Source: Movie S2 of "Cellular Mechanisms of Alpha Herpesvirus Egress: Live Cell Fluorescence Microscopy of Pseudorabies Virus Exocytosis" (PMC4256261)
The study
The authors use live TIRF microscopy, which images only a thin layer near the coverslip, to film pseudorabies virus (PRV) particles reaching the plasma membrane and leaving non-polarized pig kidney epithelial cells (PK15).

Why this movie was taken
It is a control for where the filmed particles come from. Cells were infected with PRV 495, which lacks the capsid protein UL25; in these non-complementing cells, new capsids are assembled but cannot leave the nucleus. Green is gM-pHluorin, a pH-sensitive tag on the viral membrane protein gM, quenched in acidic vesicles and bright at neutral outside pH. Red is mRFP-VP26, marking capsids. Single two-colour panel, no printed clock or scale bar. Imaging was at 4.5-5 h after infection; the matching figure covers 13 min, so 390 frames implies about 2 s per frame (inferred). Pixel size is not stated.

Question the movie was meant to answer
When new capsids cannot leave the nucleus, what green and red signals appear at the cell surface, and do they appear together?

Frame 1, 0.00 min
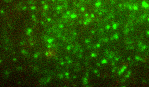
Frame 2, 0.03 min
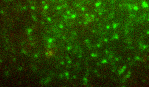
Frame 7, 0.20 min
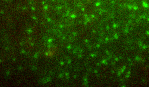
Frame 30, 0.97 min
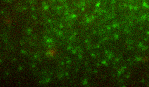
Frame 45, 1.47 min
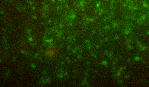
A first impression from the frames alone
Filmed deliveries are too few and too short-lived to account for the gM spots present at the start. Seen: the first frame has several dozen compact gM-pHluorin spots. Most fade within one to two minutes and the field never refills. The notes log about 30 new rises in 13 min, with lifetimes from seconds to about three minutes. Inference: at about 2.3 arrivals per minute, several dozen spots at steady state would need a mean lifetime of roughly 10-20 min, far longer than seen. The starting spots may be a longer-lived population, exocytosis may have been faster before filming, or illumination may remove them or slow delivery. Simple bleaching fits poorly because some later spots keep their brightness for most of a minute under the same imaging, although a fast initial photo-conversion of pHluorin remains possible.

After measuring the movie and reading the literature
Starting virus spots probably bleach, not leave
The 52 bright virus-protein spots present when filming begins fade at the same pace as the 27 that arrive later, which is best explained by imaging light dimming a stock of particles built up before filming, though this movie alone cannot prove the cause.

What is untested comes first. No movie here varies laser dose, documents a dark pause, or labels the S2 particles with a second stable dye, so the cause of fading in S2 is inferred.

The first reader's observation holds. S2 opens with 52 compact gM-pHluorin spots, falls to about 22 in 90 s and ends with 8. Only 27 abrupt arrivals follow in 13 min, a few perhaps false (8 in the time-reversed control). With visible lives of about a minute, such a flow would sustain two or three bright spots, not fifty.

A separate long-lived starting class is not supported. The 52 starting spots and 27 arrivals dim along one curve (tau 69 and 71 s, p = 0.93), although a 1.5-fold difference would escape us. Injected permanent spots were recovered as non-decaying, so a stable class would have shown. The reader named a shared curve as the refuting result. It does not identify the cause, because real departure at a common rate would look alike. Departure, however, would need roughly twenty-fold faster delivery just before filming.

Loss of focus is not the cause in S2: newly arrived spots are equally sharp throughout (n = 23), and fading spots widen only slightly. The best evidence for dimming in place is S4, where capsids mark the particles. Of 39 starting particles, 35 kept over half their capsid signal but only 5 over half their green. That is another microscope and a virus with normal capsid export, so applying it to S2 is inference.

S1 gives no clean support. It drifts out of focus and snaps back at frame 136, and in its 43 capsid-positive arrivals green and capsid fell equally by 100 s (0.48 and 0.47; 17 lost both, 5 lost green only). I have lowered my confidence to about 70% for this.

A small part of the signal, 5-15%, rises on frame 1 and every 15th frame, strongly in S1 and weakly in S2. pHluorin recovering in a dark pause is the simplest reading, as known for GFP; a stronger first exposure is possible.

The starting spots are best read as stock laid down before filming. The paper already reports capsid-free puncta at the start and retention after exocytosis, and plots green falling after events. The group's later paper names diffusion, movement and photobleaching for that fall. What remains new is a comparison within one movie. A pause-and-return or laser series would settle it.

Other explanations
1. Distinct longer-lived starting class (about 5%): S2 curves coincide, but a 1.5-fold difference is not excluded. S1 starting spots looked slower (175 vs 87 s), which I discount because S1 defocuses.
2. Faster exocytosis before filming with real departure afterwards (about 10% as main cause): would give one shared curve too; needs roughly 20-fold faster arrival before filming. S4 particles staying put argues against.
3. Light slows delivery (about 5%): arrivals 3, 9, 5, 5, 3, 2 per 65 frames show no early collapse; a modest late decline is not excluded.
4. Detachment or lateral spread in S2 (about 10% as main cause): S2 carries no capsid label to check; slight broadening is seen; S1 fates do not exclude it. The paper describes diffusion for some events.
5. Re-internalisation and re-acidification in place (about 3%): also leaves the capsid; not expected to be synchronised to filming onset.
6. Focus loss: rejected for S2, real in S1.
7. For the 15-frame flash only: brighter or longer first exposure, or refocusing at burst boundaries (S1's refocus at frame 136 falls on one). Not excluded, though a single-frame flash does not look like refocusing. It does not carry the main decay.

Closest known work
PMC10883806 (passages opened), nearest: same assay and lab, HSV-1 plus PRV 483. Says post-exocytosis gM-pHluorin decay combines diffusion, movement and photobleaching, and that MRC5 spots photobleached to background; particles accumulate over time. Left as new here: only the comparison of starting spots with arrivals in one UL25-null movie, and the stock/flow sum.
PMC4959669 (passages opened): PRV 495 L-particle events; separates punctate from diffusing gM; no stock/flow comparison in passages read.
PMC4169462 (passages opened): GFP time-lapse shows a fast reversible dark state then slow irreversible bleaching; H2B-GFP, not pHluorin.
PMC6258823 (listing only): pHluorin TIRF of AMPA receptors; not opened.

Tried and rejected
Repeated or spliced frames in S2: none. Drift and focus as cause in S2: drift small, fresh-spot width constant. Poorer detection at the start: similar early and late. Detection noise: time-reversed control 8 vs 27 rises; shuffling late frames gave 10 in 190, an unsuitable null because it scatters real spots in time. S1 as a second clean case: withdrawn after finding defocus and a refocus at frame 136. Stationary dual-label test in S1: no qualifying spot. A separate S1 test of 44 capsid-positive arrivals: 18 kept their capsid for about 100 s; in those, green fell 58 to 36 and red 41 to 28, not discriminating. Recompression keyframes behind the 15-frame flash: unlikely, original encoding unavailable. Absolute lifetimes: biased, used only comparatively.

